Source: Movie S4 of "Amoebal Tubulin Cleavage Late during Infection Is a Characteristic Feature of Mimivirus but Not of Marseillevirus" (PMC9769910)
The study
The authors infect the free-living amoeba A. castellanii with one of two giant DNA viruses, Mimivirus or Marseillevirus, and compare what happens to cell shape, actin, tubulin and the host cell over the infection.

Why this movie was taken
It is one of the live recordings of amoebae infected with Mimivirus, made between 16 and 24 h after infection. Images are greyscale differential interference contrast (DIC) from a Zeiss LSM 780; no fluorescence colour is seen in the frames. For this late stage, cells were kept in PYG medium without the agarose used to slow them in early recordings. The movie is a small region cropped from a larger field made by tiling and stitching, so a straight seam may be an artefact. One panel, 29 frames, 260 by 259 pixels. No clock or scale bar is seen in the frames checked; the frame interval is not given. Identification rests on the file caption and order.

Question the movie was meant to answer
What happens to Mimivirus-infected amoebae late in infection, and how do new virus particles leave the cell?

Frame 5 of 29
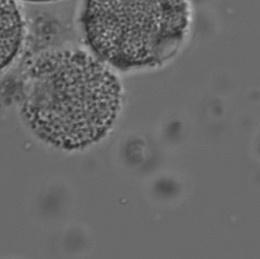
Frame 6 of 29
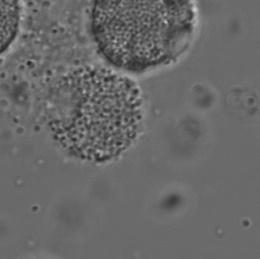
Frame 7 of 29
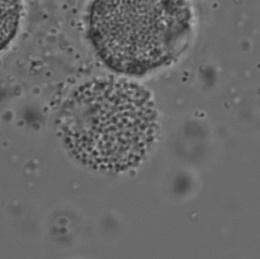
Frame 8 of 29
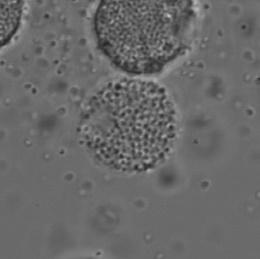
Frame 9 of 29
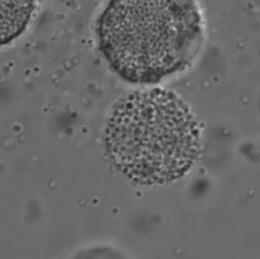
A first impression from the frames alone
Granules loosen abruptly at rupture but then hold a round, cohesive body of almost unchanged width. Seen: between frames 4 and 5-7 the bright rim fades and the granules become separately resolved. The width hardly changes, and the mass survives sideways displacement through frame 16 with only sparse loss. Established knowledge: Mimivirus particles carry a dense coat of surface fibrils. Inference: particles freely suspended behind a torn membrane should disperse, so a gel, residual cytoskeleton, a mostly closed envelope or fibril-fibril contacts probably bind them. Such a retained package would make progeny release a separate, slower step than membrane failure. The cohesion is clear; what holds it is not.

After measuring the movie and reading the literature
Torn amoeba keeps its virus load, loosely
In one Mimivirus-filled amoeba that breaks open, the packed virus-like granules abruptly loosen and lose their fixed arrangement, yet most stay together in a round body of the same width for many frames; a rearranging remnant also survives in the one cell filmed as bursting.

Late in Mimivirus infection the amoeba is a round bag packed with granules of virus size. What happens to this load when the cell opens? No membrane or cytoskeletal marker and no frame interval are available, so the holding mechanism cannot be tested here.

In the one cell followed, the observation holds. Between frames 4 and 5 the granules spread apart: density falls from about 23 to 18 per 1000 px and spacing grows from about 6.8 to 7.4-8.1 px, while an intact neighbour shows no such fall. The radius stays 48-50 px to frame 16, apart from one edge-cut frame. The 'fading rim' is weaker than claimed: it dips and recovers. 'Sparse loss' is understated, since density fell about a fifth; free granules peak at frame 8 and then decline.

Do the granules move as one elastic body? Before rupture, yes: patches match between frames at 0.91 and 0.82. From frames 3-4 the match drops to 0.46-0.54, near the level of unrelated frames, while the neighbour stays at 0.73-0.94. A wide search does not restore it, and after rupture one-frame and five-frame lags are alike, 0.52 and 0.50. So the load appears to pass from a fixed to a rearranging packing, yet is retained. Rolling out of plane could mimic this; the clear patch staying at the left edge in frames 5-8 argues against it only there.

Movie S3, presented as a burst, agrees in part (1 of 1): many granules spill, but a clump lasts to the end, with lower density and little or no granule memory beside a neighbour at 0.80. Its state before rupture spans a single frame, so the change itself is not tested there.

What holds the body? A firm scaffold is disfavoured. Constant width with fewer granules favours a partly open boundary; weak stickiness or a soft gel remains possible, especially for the ragged S3 remnant. Dilution alone does not explain the loosening: memory is lost one interval before density falls, as a bleb appears at frame 4, and it mostly does not return when density does in frames 22-26.

The source reports slow release over 2-3 h and complete bursting in seconds, and pictures remnants in Fig. 3B without describing them; Fig. 7 draws simple rupture. Gradual release from shrinking amoebae is known for pandoravirus. Ten searches found no report of loosening with retention, within openly licensed literature. A membrane dye and faster imaging would decide it.

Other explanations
1. Weak reversible granule-granule stickiness (surface fibrils) or a soft gel that flows over minutes, no complete boundary. Probability 0.3. For: S3 remnant and frames 27-29 are ragged with no visible membrane; late S3 remnant keeps slight memory. Against: constant radius at falling density in the main movie.
2. Firm elastic gel or scaffold fixing each granule. Probability 0.08. Against: no granule memory after rupture while the neighbour keeps it; the paper reports actin depolymerisation and tubulin cleavage. Survives only if the body rolls out of plane in every interval; the clear patch staying at the left edge in frames 5-8 argues against that for those frames only.
3. Focus or rolling artefact producing apparent loosening. Probability 0.12. For: one focal plane, the body moves past its neighbour, and blur lowers correlation (0.75 at sigma 2.5 px). Against: granules become better separated, radius unchanged, neighbour steady, S3 remnant behaves alike.
The premise that particles behind a torn membrane must disperse at once is too strong: a small tear plus crowding can retain them.

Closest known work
Nearest: PMC9769910 (source, opened): same cells, slow release stated and remnants pictured. Left as new: loosening at unchanged width, loss of granule memory, and the described remnant after a burst.
PMC8552732 (opened, passages): pandoravirus particles released from amoebae that gradually shrink; other virus, no granule packing or motion.
PMC10100661 (opened, passages): Mimivirus-infected cells keep contractile vacuoles until just before bursting; no remnant in the passages read.
PMC7930090 (opened, passages): X-ray imaging of another giant virus; release by rupture or exocytosis, fixed cells.
PMC8262949 (opened, passages): Trypanosoma cruzi, membrane rupture with loss of peripheral actin; a conceptual analogue with motile parasites.
PMC10117803 (opened, passages): speculates that amino sugars make giant-virus surfaces viscous or sticky; bears on rival 1 only.
PMC5680342 (abstract opening only): glass-like cytoplasm, a physical analogue.

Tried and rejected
Texture-threshold segmentation merged the body with neighbours; replaced by seeded circle fits. Whole-body rigid matching (synthetic control 0.98) could not exclude local deformation, so local patches, a wide search and lag curves were used. Spectral peak spacing was noisy; the centroid was used. Free-granule counts were rejected as a conserved total. Re-freezing as the body shrinks was considered and dropped: density returns but memory mostly does not. Frames 16-17 and 21-22 change surroundings abruptly, so cell identity across them is assumed. Circle fits at 21 and 27-29 are rough. The late neighbour in frames 23-26 gave only 0.52-0.91 at the image edge, so the late-stage control is weak.

